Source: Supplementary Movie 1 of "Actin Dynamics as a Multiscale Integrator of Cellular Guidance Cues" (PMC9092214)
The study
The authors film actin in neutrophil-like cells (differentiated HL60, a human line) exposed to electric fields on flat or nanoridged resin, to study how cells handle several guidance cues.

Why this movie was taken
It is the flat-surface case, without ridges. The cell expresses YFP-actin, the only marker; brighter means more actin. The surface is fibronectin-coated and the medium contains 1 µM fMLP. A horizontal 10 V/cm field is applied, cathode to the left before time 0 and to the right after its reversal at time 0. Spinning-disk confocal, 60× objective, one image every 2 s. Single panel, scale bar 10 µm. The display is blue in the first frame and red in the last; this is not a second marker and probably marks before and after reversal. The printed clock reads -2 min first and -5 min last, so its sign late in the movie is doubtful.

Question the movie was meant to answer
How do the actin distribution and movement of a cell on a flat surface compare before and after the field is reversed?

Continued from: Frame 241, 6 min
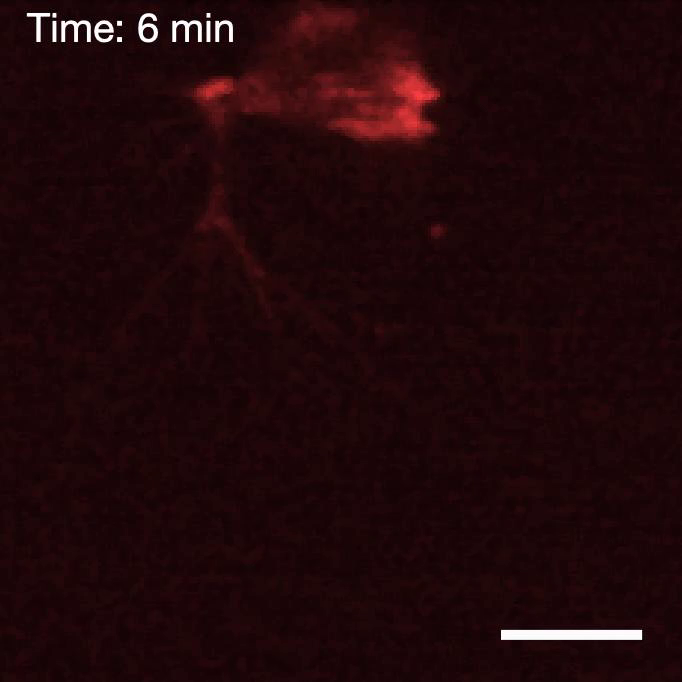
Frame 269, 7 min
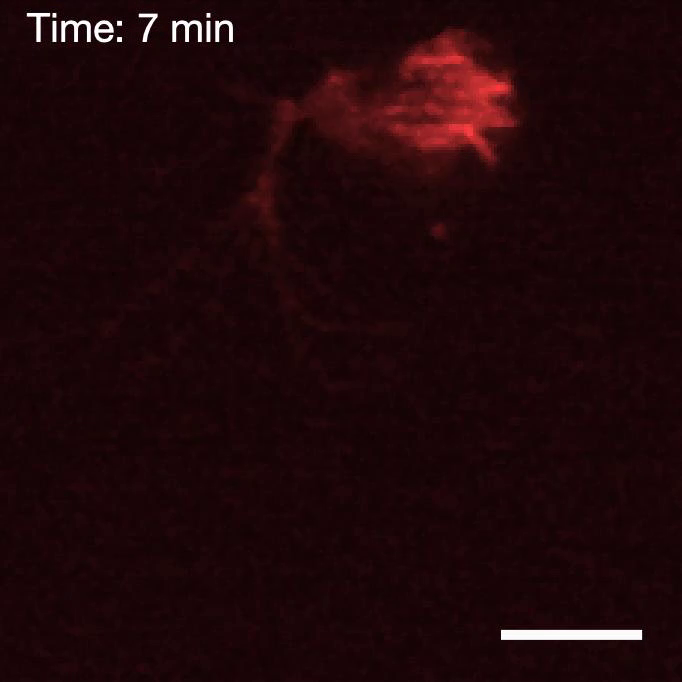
The cell is now migrating steadily toward the new cathode, with protrusion and rear retraction almost balanced, unlike the contraction-dominated phase before. Over roughly 55 s the front gains about 5.5 µm and the trailing end follows by about 6 µm. The rear knob loses its actin concentration, and its tether shortens by about 2 µm as the node is dragged roughly 3.5–4 µm, probably through myosin tension and slipping adhesions. Its retraction fibres bend rather than detach.

The front keeps trying side branches. The old perpendicular lobe collapses, a dim veil bulges from the lower flank and then fades, and a new actin-rich lobe grows from the upper front. These look like short-lived assembly bursts within a stable polarity.

Streaks fill the front midway, parallel to the field and still about 1.3 µm apart, as ridge templating predicts. Late on, a roughly 3 µm spike, perhaps a filopodium-like bundle or fold, extends obliquely across them, so not all actin follows the pattern.

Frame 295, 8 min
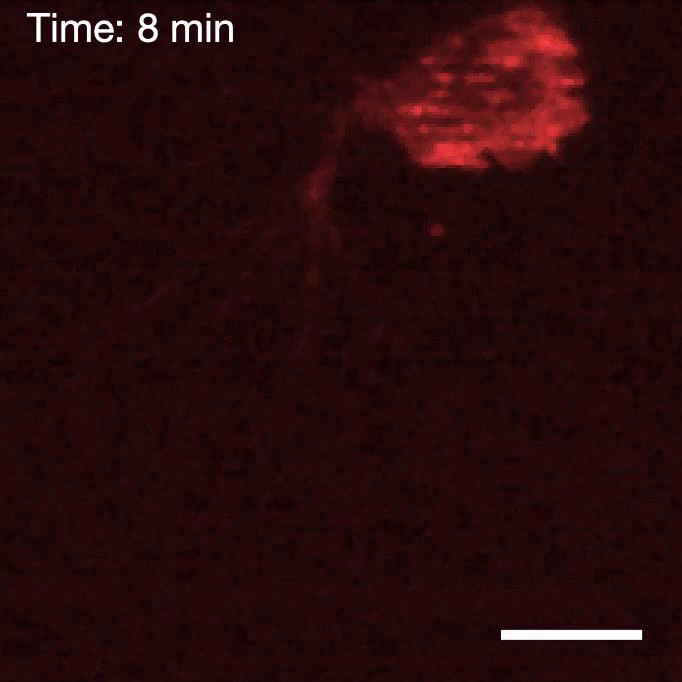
The cell is spreading its new front into a broad fan while still migrating toward the new cathode. Over roughly 50 s the leading edge gains about 5 µm and the trailing end 4–5 µm, so the two ends nearly keep pace; the cell spreads mainly by widening about 3 µm across the field axis.

YFP-actin shifts from a dense front mass to a rim around a dimmer, streaked interior, as expected if branched actin assembles at the edge and older filaments turn over behind it. The oblique spike is absorbed into the flank early. A lower-flank lobe then extends, briefly tapers and broadens into an actin-rich foot, while a dim veil later spreads beside it toward the front, probably young lamellipodium.

The node is dragged nearly 4 µm, but the tether shortens by only about 1 µm, so the attachment slips along with the cell. The long curved retraction fibre disappears early, probably by detaching or recoiling, while other faint fibres fan out. Interior streaks remain parallel to the field but break into short dashes, as though filaments are lost piecemeal along the ridges.

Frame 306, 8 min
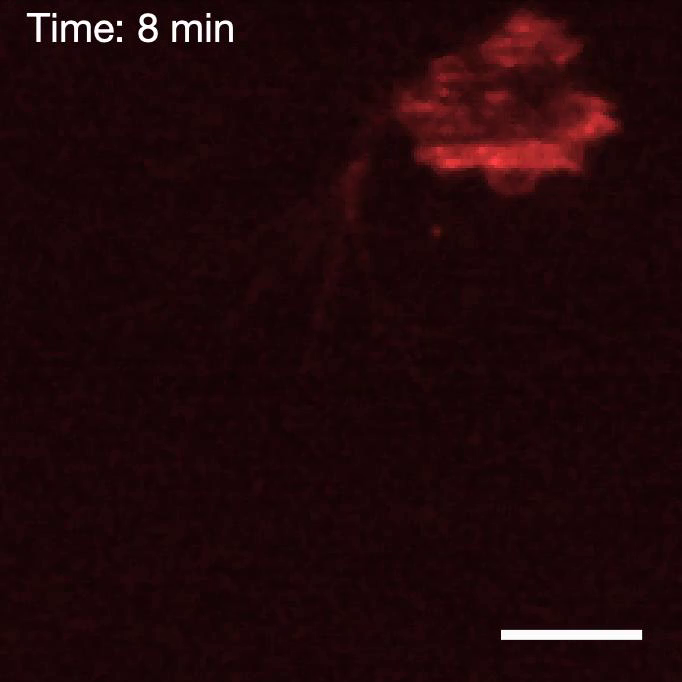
The cell is splitting its fan-shaped front into two lobes while its rear keeps pace, so it still moves toward the new cathode. Over roughly 20 s the leading lobe narrows to a blunt point and gains about 2 µm, and the trailing end follows by nearly 3 µm. Between this lobe and the upper one, actin dims and the edge draws back about 1 µm, probably where branched assembly has stalled.

On the lower flank, the actin-rich foot and neighbouring veil join into a straight band about 11 µm long, parallel to the field. A dim dome with a faint actin rim then bulges about 1.5 µm beyond it. A young lamellipodium is likely, though a bleb rebuilding its cortex could look similar. The band's straightness fits ridge guidance, but the dome crosses that line, so any guidance is not absolute.

The node is dragged almost 3 µm as its neck fades, suggesting a stretched, thinning tether. Fibres trail behind it, so some attachment probably remains.

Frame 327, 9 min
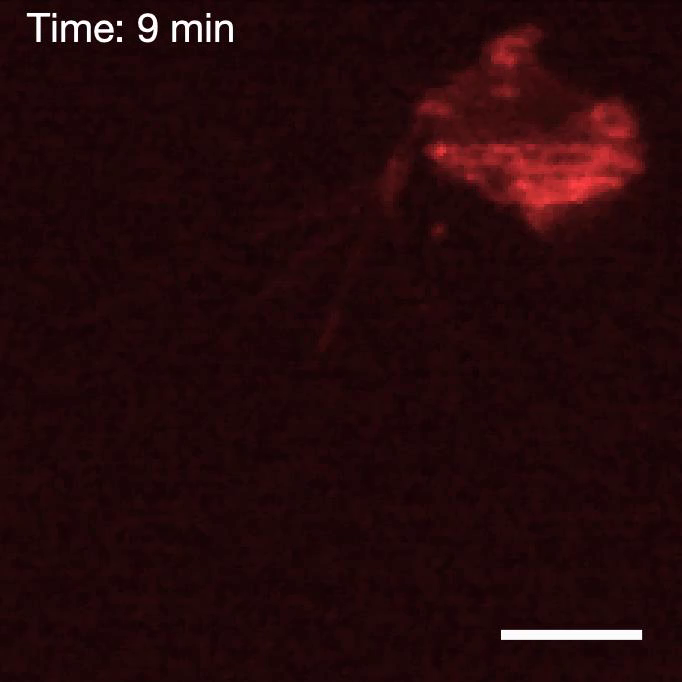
The cell is turning its lower flank into the strongest protrusive zone, so its front now advances obliquely, toward the new cathode and away from the shrinking upper lobe. Over roughly 40 s the dim dome widens, fills with actin and pushes out about 2.5 µm, ending with a thin veil beyond a dense edge. This steady growth and filling favours a lamellipodium over a bleb. The tip facing the new cathode gains less than 2 µm, while the upper lobe narrows and withdraws about 1 µm, perhaps because assembly has shifted to the lower side.

The straight band breaks into parallel streaks that spread into the new territory, again about 1.3 µm apart. Ridges could guide this assembly, but they do not stop the edge crossing them. Late on, a ring of actin forms in the upper part of the front, perhaps a ruffle or macropinocytic cup.

The rear edge follows by about 1.5 µm and the node by nearly 3 µm, so the attachment keeps slipping, with faint fibres still behind it.

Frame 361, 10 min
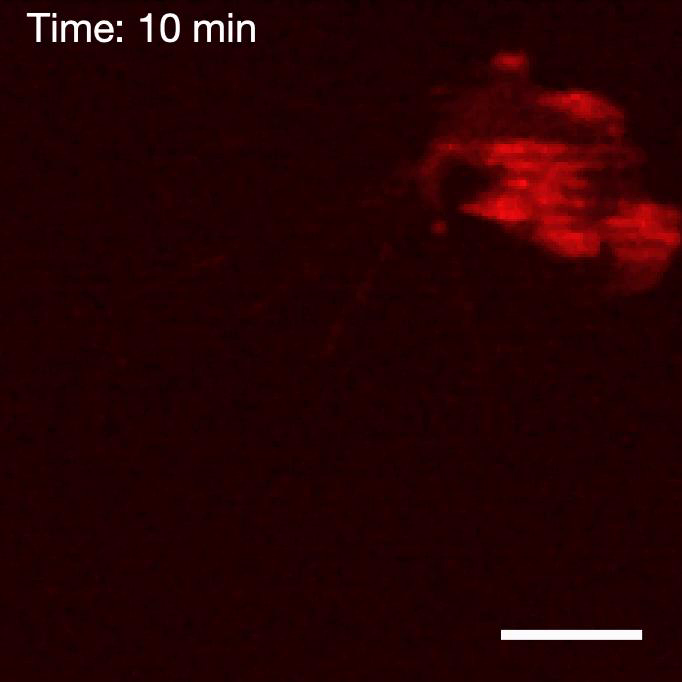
The cell keeps steering its front obliquely, and its lower lobe becomes the leading edge as the earlier tip facing the new cathode dims and stalls. Over roughly 65 s this lobe advances about 4 µm across the field axis, first as a ragged, actin-filled tip, then as a dim dome with an actin rim. Late on it fills with actin and pushes toward the new cathode to the edge of the recorded field, suggesting repeated rounds of edge assembly followed by filling.

The uppermost lobe shrinks by nearly 2 µm to a knob. The actin ring is lost early, and a broader patch forms there, fitting a brief ruffle or cup without distinguishing them.

Behind the front, streaks in register cross the new territory, and late on a pointed actin spur extends almost 2 µm backward along them. This fits ridge guidance acting in both directions. The rear node fades into a thin, curved strand, probably a slackening tether, while faint fibres remain on the substrate.

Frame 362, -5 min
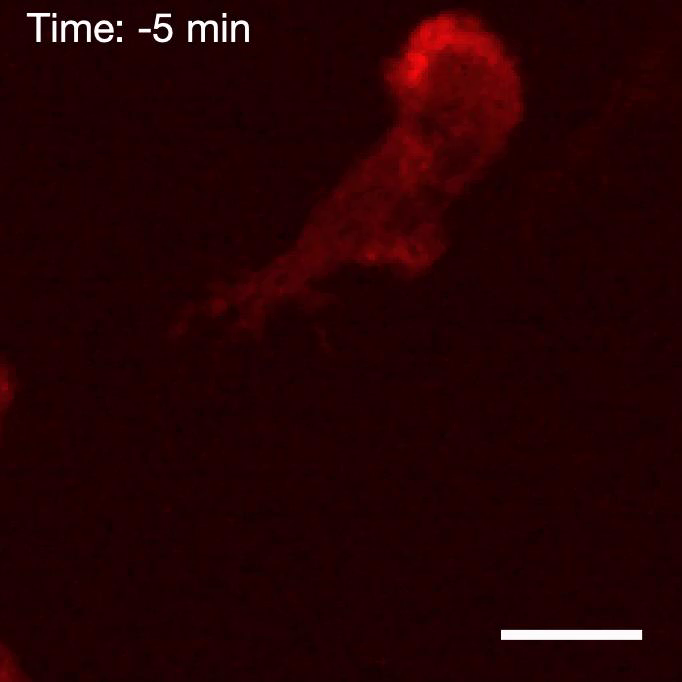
The movie now shows a different cell in a separate recording, so this change is not a response of the cell followed so far. The image is the closing frame of the study's flat-surface reversal recording, where it falls at clock 10 min; the printed -5 min is therefore wrong, and this cell has spent about 10 min in the reversed field.

It is polarised along an axis about 30 µm long and oblique to the field, with its rounded end toward the new cathode and away from the opposite flank. YFP-actin forms a cap around that end, probably the leading lamellipodium, strongest on the shoulder turned away from the new cathode. A second actin-edged lobe bulges from the flank, and the opposite end tapers into branched strands, probably a rear tethered by retraction fibres. A single frame cannot show its direction of travel.

Its actin is mottled, without parallel streaks, which fits a surface without ridges and supports the view that ridges produced the streaks in the earlier cell.

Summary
This neutrophil-like cell presumably crawls by assembling branched actin at its front and contracting its rear with myosin; only YFP-actin was seen. From -2 to 0 min, several actin-rich lobes competed at the periphery while the cell shifted toward the first cathode, dragging a tether. Reversal at 0 min brought no immediate flip: the old front kept advancing at 1 min, and by 2–3 min protrusion faced mainly across the field. A corner of this existing margin extended toward the new cathode at 3–4 min. Between 4 and 5 min it outgrew the old front, which then collapsed, and by 6 min the former front had become the trailing end. At 7–8 min protrusion and retraction were nearly balanced. From 8 to 10 min the front fanned out, split and steered obliquely, with its attachment slipping behind. The last frame, misprinted as -5 min, is the 10 min frame of another cell, in the study's flat-surface reversal recording.

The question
This movie does not answer it for a flat surface, because its cell lies on nanoridges parallel to the field: actin streaks 1.3 µm apart move only with the substrate, turn through 90° in the study's perpendicular-ridge recording and are absent in its flat ones. On these ridges, actin before reversal (-2 to 0 min) was strongest in cathode-facing lobes, and the cell moved modestly that way. Afterwards it persisted at the old front and upper margin (1 and 3 min), then concentrated in a new front facing the new cathode (5–7 min). The tethered rear never became a front. In the flat recording, by contrast, one broad actin cap faced the old cathode at 0 min, swung across the field at 2 min and faced mostly toward the new cathode by about 4 min. Whether the field caused either turn is unproven from one cell each without a field-off control.

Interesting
Old and new fronts coexisted until about 4–5 min, and the old one dimmed only after the new one was advancing. The flat cell instead steered a single cap, so ridges may help two fronts persist. Membrane tension, which limits secondary fronts in neutrophils (PMC4900667), or shared Rac could explain the final collapse; direct field inhibition could too. Confidence is moderate in the order, low in the mechanism. Rac and tension reporters, or local optogenetic Rac activation without a field, could test it.

The outer actin band advanced across the ridges in jumps, about six in the 160 s before 3 min, each roughly one ridge spacing. Ridges therefore seem to bias where actin assembles without confining the edge, perhaps through WASP, which helps neutrophil-like cells follow nanoridges (PMC8719638). Confidence is high in the jumps, low in the molecule. WASP imaging or knockout on the same ridges would test it.

The rear node slipped for minutes, trailing fibres, and never became a front. Persistent adhesion and contractility may make the rear resistant to repolarisation. Confidence is low; stage drift of about 1.5 µm over the first 3–4 min limits small movements. Integrin and myosin imaging, with ROCK inhibition or laser cutting of the tether, would test it.

